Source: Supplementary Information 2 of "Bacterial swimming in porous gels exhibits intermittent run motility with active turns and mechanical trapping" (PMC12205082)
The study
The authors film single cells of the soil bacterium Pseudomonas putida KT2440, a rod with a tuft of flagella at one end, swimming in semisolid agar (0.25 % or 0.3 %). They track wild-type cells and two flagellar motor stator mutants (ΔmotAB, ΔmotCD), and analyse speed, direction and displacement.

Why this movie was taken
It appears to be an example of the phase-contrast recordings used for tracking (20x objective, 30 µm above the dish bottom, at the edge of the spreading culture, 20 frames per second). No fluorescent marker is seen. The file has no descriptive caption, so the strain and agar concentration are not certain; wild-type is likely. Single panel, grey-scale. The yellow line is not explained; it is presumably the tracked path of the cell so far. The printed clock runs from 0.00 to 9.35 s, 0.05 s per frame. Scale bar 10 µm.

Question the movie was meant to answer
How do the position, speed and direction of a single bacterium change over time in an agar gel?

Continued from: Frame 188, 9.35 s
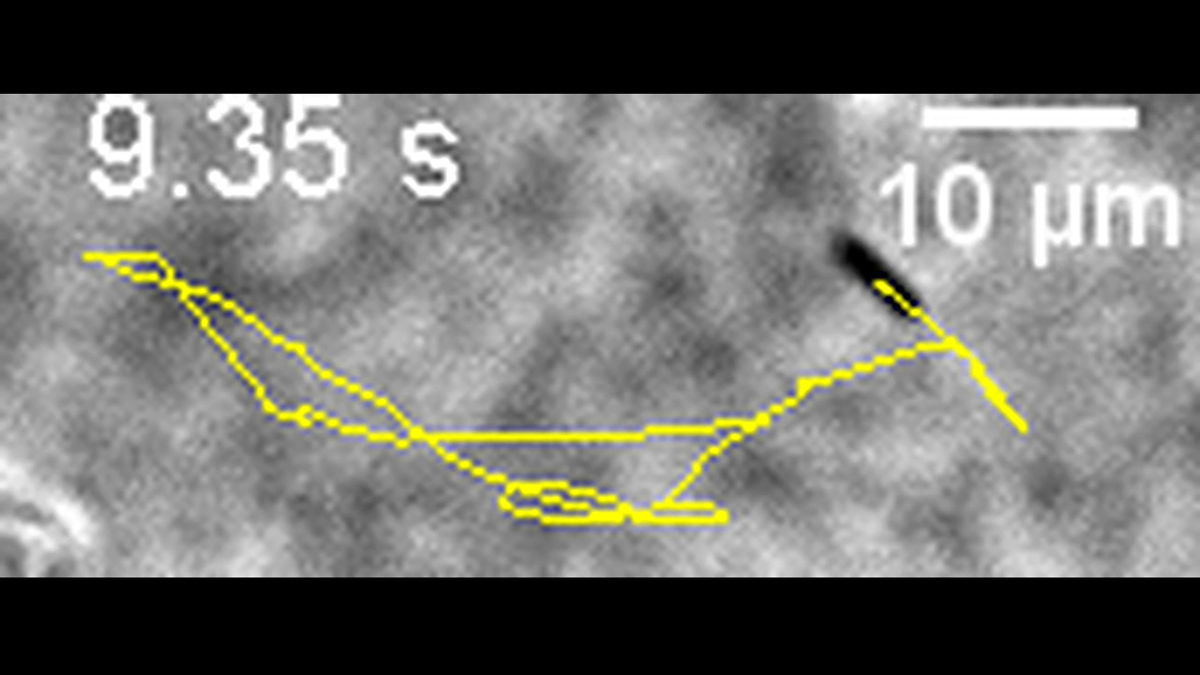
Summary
A *P. putida* cell (probably wild-type) explores agar in runs, stalls and reversals. Unseen polar flagella supply thrust, and the unseen mesh probably steers, brakes and holds the rod. The cell first shuttles within a small region, reversing at about 0.45–0.60 and 1.05–1.15 s, then breaks out and swims some 33 µm from its start. A third reversal, at 2.55–2.65 s, is followed by a pivot and a new route. A fast run brings it back beside its starting point by 3.85 s. After a shorter stall (3.95–4.30 s) and a sharp turn, it is trapped from about 4.60 to 8.85 s, gaining only two small, abrupt steps, near 6.45 and 8.50 s. At 8.85–8.95 s it backs out, runs on another heading and stalls again. Several earlier stalls ended without a reversal, so pivoting and backing out are alternative exits. This fits other work on *P. putida* in agar, which separates short, motor-driven stops and reversals from longer mechanical traps that often have to be left by reversing (PMC13507469).

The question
The movie answers this clearly for one cell, within its focal plane. Speed switches between near zero and runs of about 20–75 µm/s from frame to frame, often within 0.05–0.1 s. Direction changes by four reversals (around 0.5, 1.1, 2.6 and 8.9 s), by curved runs and by pivots during slowing or arrest, up to 80–90° at 4.45–4.60 s. Position is farthest from the start near 2.55 s, nearly back at 3.85 s and only about 9 µm away at 9.35 s, after a path of roughly 120 µm. Causes are answered only partly: flagella, pores and depth are unseen, and one cell cannot represent a strain or agar concentration.

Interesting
1. Reversals were about 0.5–1.5 s apart early on, but no sustained one was visible for over 6 s before the last, including most of the trap; one blurred frame at 6.40 s hints at a brief backward slip. Switching could be random, or suppressed by load; a switch without movement is also possible. Low confidence. Test: label the flagella and compare switching in free and trapped cells.

2. Runs with the original leading pole peaked at about 50–60 µm/s; with the opposite pole, at about 70–75 µm/s. In liquid, pushing and pulling are similarly fast and wrapping is slower (PMC5711944), so the fastest runs were probably not wrapped, but different pores could explain the difference. Low confidence. Test: compare both directions in many cells with labelled flagella, in liquid and gel.

3. In the trap, the cell stepped forward about 1 and 2 µm, each time mostly within 0.05 s, and eased back by about 0.3 µm after the second step only. Thrust may make an elastic mesh yield. Moderate confidence in the steps, low in the cause. Test: track beads bound to agar beside trapped motile and paralysed cells, with fast three-dimensional imaging.

